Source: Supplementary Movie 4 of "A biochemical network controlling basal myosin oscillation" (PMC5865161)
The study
The authors film the basal side of the follicle cells that cover Drosophila egg chambers, dissected and kept alive in culture medium. It was already known that myosin II levels there rise and fall repeatedly; they study the proteins that regulate this myosin.

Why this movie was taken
It follows the two subunits of myosin light-chain phosphatase, the enzyme that counteracts myosin activation, in one representative wild-type cell. Flw (catalytic subunit) is tagged with YFP by a protein trap in its own gene; MBS (regulatory, myosin-binding subunit) is tagged with RFP. Left panel: merge, Flw green, MBS red; middle: Flw alone, grey; right: MBS alone, grey. Confocal imaging at a plane about 1 µm beneath the basal surface. One frame every 0.5 min, 31 frames; the printed clock runs from 0' to 15' (minutes). Scale bar 5 µm. A dashed yellow square is drawn on the merge in the first frame; its meaning is not stated for this movie. Myosin is not shown and cell outlines are not marked.

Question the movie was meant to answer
How are Flw and MBS distributed at the basal side of the cell over time, and how do the two signals compare in place and timing?

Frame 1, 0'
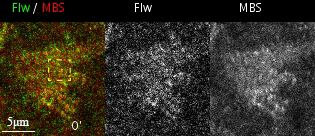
The follicle cells form a single-layered epithelium around the germline of the egg chamber, their basal surfaces resting on basement membrane. Earlier work showed that parallel actin bundles beneath this surface carry myosin II, whose level rises and falls every several minutes, squeezing the chamber and helping it elongate. Rho kinase drives myosin on by phosphorylating its regulatory light chain. Myosin phosphatase removes that phosphate: Flw is the catalytic subunit, while MBS holds it and directs it to myosin. Rho kinase can also inhibit the phosphatase through MBS in many systems. The movie asks whether the two subunits share the same places and rise and fall together.

At the start, both subunits are already concentrated in one broad, irregular basal domain roughly 10 µm across, presumably most of one cell's basal side, with much weaker signal around it. Their domains largely coincide, and each is denser in clusters near one end, where the merge shows overlap, as expected if they work as a holoenzyme. MBS looks more continuous; Flw is grainier, but its signal is weak and noisy, so single-speck mismatches mean little. One frame cannot show whether this enrichment is rising, falling or steady, nor what myosin is doing.

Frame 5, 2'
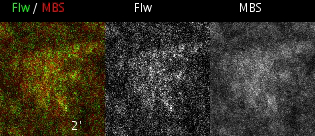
The cell keeps both phosphatase subunits on its basal side over these two minutes, but their local arrangement changes. MBS is still in distinct clusters near the tapering end of the domain at 1', then becomes smoother and somewhat weaker by 1.5' to 2', leaving one main patch there. Flw is enriched in a short streak at about the same place, so the subunits still share territory as their pattern loosens. That fits a holoenzyme whose attachment to the basal actomyosin network is short-lived, with complexes probably leaving clusters for a more diffuse pool or the clusters themselves coming apart. A slight focus shift could also soften MBS clusters, so this is not yet proof of release.

Flw's fine pattern differs from one half-minute to the next, mostly within its noise, and its overall level shows no clear trend. The modest MBS decline may begin a falling phase, but two minutes cannot establish a cycle or show whether the two change in step.

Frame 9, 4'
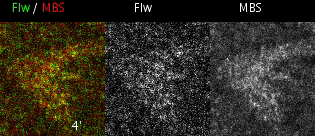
The cell keeps both phosphatase subunits in shared local clusters, so the smoothing of MBS by 2' was not the start of a sustained fall, as I had suggested. MBS is still mostly diffuse at 2.5', but at 3' clusters reappear near the tapering end and along a short streak beside the main domain. At 3.5' one tapering-end cluster is strong in both subunits at the same spot, and it weakens by 4', leaving MBS in a forked pattern with a weaker zone between its arms and Flw broadly following it.

How much the cell itself regathered is uncertain. At 3' the image grain steps up everywhere, including outside the cell, and stays up, so a refocus or imaging adjustment probably restored at least part of the cluster contrast. The shared position of the clusters does not depend on that change and supports Flw and MBS binding the actomyosin cortex as one complex, while their fading by 4' suggests binding that lasts about a minute. The arms diverge, so they cannot all follow one set of parallel actin bundles; they lead toward corners of the original domain. Whole-domain levels show no clear cycle yet.

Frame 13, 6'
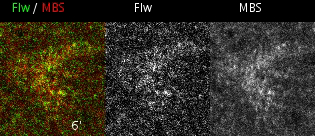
The cell narrows the basal region that holds phosphatase, with both subunits withdrawing from its margins and staying where the arms join. Between 4' and 6' the MBS-rich area shrinks by about a fifth, as signal is lost from the zone between the arms, from the margin beside the lower arm and, for MBS, from the outer end of the upper arm. The lower arm loses about a quarter of its MBS and a third of its Flw, while the junction keeps nearly its full level of each. The short streak between the arms weakens in both channels after 4', with a last Flw spot at 5.5', and is almost gone by 6', while a compact shared cluster remains in the lower arm. Co-loss and co-retention at the same places are further support for a holoenzyme.

Loss at the margins with a steady centre argues against bleaching alone. Complexes may be leaving the peripheral cortex for the cytoplasm, or the cell's basal contractile zone may itself be drawing in, though a focus drift could contribute. If myosin recruits the phosphatase through MBS, this may track falling myosin; alternatively, phosphatase loss would favour myosin activation. Without myosin shown, neither can be chosen, and a cycle would require the signal to recover.

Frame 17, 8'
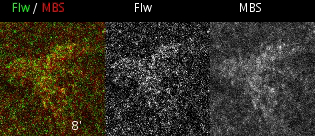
The cell hollows out the sides of its phosphatase-rich domain, and what remains takes a clearer three-armed form in both subunits. The cluster shared by Flw and MBS in the lower arm is strong at 6.5', when MBS also brightens briefly along the upper arm. By 7' the cluster has largely dispersed, and by 8' both proteins lie along three broad arms that meet at one point, with weaker signal between them. The upper arm's outer end keeps dimming in MBS, while the third arm, opposite the fork, holds more of both subunits than it did at 4'. Because the subunits settle into the same layout, they probably still bind the cortex as a complex, with clusters dissolving into a more diffuse bound pool or the cytoplasm.

The arms end at what were the three corners of the starting domain, so they are most simply the remaining points of one cell's basal zone. In the study's companion movies, MBS and Flw likewise occupy much of a single cell's ragged, pointed, myosin-rich basal zone. Without an outline marker, a corner where several cells abut is not excluded. The 6.5' brightening is too brief to count as recovery, so no cycle is established yet.

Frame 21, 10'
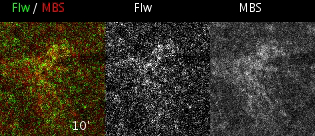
The cell shifts its phosphatase within the upper arm toward the base of that arm, while the arm shortens and begins to swing toward a more upright position. Flw gathers into a compact cluster there at 8.5' and 9', with MBS raised nearby. Flw softens at 9.5', but the shared enrichment is still present at 10', when the arm's outer end has faded further. The lower arm behaves differently in the two channels: MBS falls by about a fifth to a quarter by 9.5' to 10', whereas Flw stays low but steady, clearly above the surroundings. MBS also picks out thin strands along the edges of the lower arm, distinct by 10'.

The site of retention is therefore shared, which fits a holoenzyme, but loss from the lower arm is shown only for MBS. Flw's noise could hide a matching drop of this size. Neighbouring arms behaving differently suggests local control of cortical binding, probably through local differences in myosin or Rho kinase activity, although tilt of the tissue could also dim one side. The MBS strands could be cell margins or actin-associated pools. The region as a whole has not recovered, so a full cycle remains unproven.

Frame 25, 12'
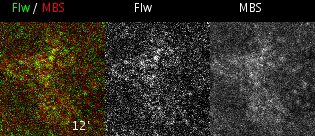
The cell remodels the upper part of its basal domain: the upper arm leaves its slanted course and by 11' stands almost upright. Both subunits follow it, fading from the old slanted stretch while rising above the junction, and the shared Flw-MBS cluster at the arm's base disperses by 10.5'. So the sparing I described at 10' was brief, and was part of a change of shape rather than lasting local control. Since signal is lost on one side and gained on another, the complex is probably following the actomyosin zone, or the cell's own basal outline, as it moves; a tilt of the tissue could exaggerate this.

From 10.5' MBS is strongest where the arms meet, with Flw loosely following, and the third arm keeps its level. MBS also returns to the lower arm as a broad haze, clear at 12' and nearly at its level of about 5'; Flw shows no rise there beyond its noise. The thin MBS strands are no longer distinct by 10.5', so they were probably short-lived cortical pools or a focus effect. At 12' Flw forms a compact spot near the junction, where MBS is also raised but not spot-like; in one noisy frame it does not show the subunits separating.

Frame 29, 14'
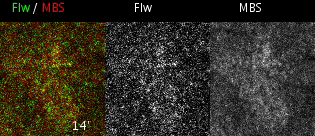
The cell moves the balance of its phosphatase from the junction into the lower arm, which lengthens and broadens. MBS is sharpest at the junction and the base of the upper arm at 12.5', with Flw following the same line, then softens by 13'. By 14' the junction has lost about a third of the MBS it held at 12', while the lower arm and its tip hold as much of both subunits as at the start, and both share a small patch in the upper arm. The third arm keeps most of its signal but looks more diffuse.

The lower arm has thus fallen and recovered locally in both subunits, from about 5.5' to 14', the first such return in the recording. Some of it reflects the arm extending into this ground, so it is not simply a binding cycle. The match is looser at 13.5': Flw jumps around the junction by about a third for one frame while MBS there is flat, and Flw is at its lowest in the lower arm as MBS dips slightly. Flw's noise could explain this, as could some MBS without Flw bound. Redistribution among arms, rather than a region-wide rise, leaves a whole-cell cycle unproven.

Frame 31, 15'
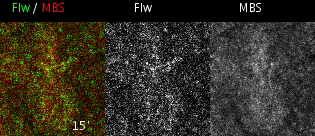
The cell ends the recording by spreading the phosphatase from the upper arm through the junction into the lower arm, so the thinning at the junction at 14' did not last. MBS fills it in by 14.5' and forms one continuous, soft-edged band at 15', while the third arm remains as a broad haze. Flw is diffuse at 14.5', then broadly follows the band at 15', and the lower arm keeps its recovered level of MBS.

Flw also lines up along a thin, bent streak running sideways from the junction at 15'. A shorter Flw row lay near there at 14', and MBS forms a short spur at the same place at 14', 14.5' and 15', so the inner part of the streak is probably a real, shared structure such as a small corner of the cell or an actin-associated pool. Only its outer half lacks raised MBS, in a single noisy frame, which is weak evidence for Flw without MBS.

Over 15 minutes, the subunits share territory as the domain narrows, changes shape and partly refills, as expected of a holoenzyme exchanging at the cortex. The return is local, and without myosin the movie cannot show whether phosphatase follows or drives its pulses.

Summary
Myosin phosphatase opposes the Rho kinase-driven activation of basal myosin II: MBS targets the enzyme and Flw removes the activating phosphate. At 0' the cell holds both subunits in one broad basal domain, with shared clusters near its tapering end. MBS smooths by 2' and is clustered again at 3', partly because the imaging itself changes then. From 4' to 8' both subunits withdraw from the margins but mostly stay at the junction, leaving three arms that end at the corners of the starting domain. The upper arm keeps a shared Flw-MBS enrichment at 8.5' to 10', shortens, and by 11' has swung almost upright, with both subunits following. MBS returns to the lower arm by 12', and by 14' both subunits there are back near their starting level. By 15' MBS forms a soft continuous band that Flw broadly follows. The likely process is a holoenzyme exchanging between the cytoplasm and cortical actomyosin within a basal zone that is changing shape. Focus drift, tissue tilt and bleaching may account for some of the gradual fading.

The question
The movie answers partly. Its clearest answer is about place: Flw and MBS are enriched in the same basal domain throughout, as clusters over a diffuse pool, and their fine patterns match well beyond chance in nearly every frame, best before 7' and more weakly after 13'. For timing, they lose the margins together from 4' to 6', turn with the upper arm at 10' to 11', and both fall and recover in the lower arm between about 5.5' and 14'. Their half-minute changes in the lower arm and at the junction agree best with no delay, which supports a shared complex, but Flw's noise means a short lag cannot be excluded. The match is not exact: Flw gathers alone around the junction at 13.5', and MBS falls in the lower arm by 10' without a clear Flw drop. Over the recording the domain loses about a third of its signal, most of it by 8', and only the lower arm recovers, so no whole-cell cycle is shown. Nor is any relation to myosin, which is not imaged.

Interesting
Small clusters come and go within about a minute, whereas the larger domain changes over several minutes. This could mean fast exchange at binding sites whose number changes slowly. I am moderately confident, since focus shifts and noise shorten the apparent life of clusters. Photobleaching recovery, alongside a basal membrane marker to track focus, would test it.

The domain hollows into three arms, and one of them swings by some 40 degrees while both subunits keep to it. The arms are most likely the points of one cell's contractile zone, since the companion movies show single cells with ragged, pointed basal myosin, and earlier work places Rho kinase and myosin in the middle of the basal cortex [PMC5399299]. I am sure of the layout and the swing, but not whether the cell outline or only the contractile zone moved. A membrane marker imaged with myosin would separate these.

The lower arm loses and regains both subunits, while the rest of the domain does not recover. This could be a local phosphatase pulse, or the arm moving away and growing back. My confidence in a pulse is low. Imaging myosin and a membrane marker alongside MBS would distinguish them.

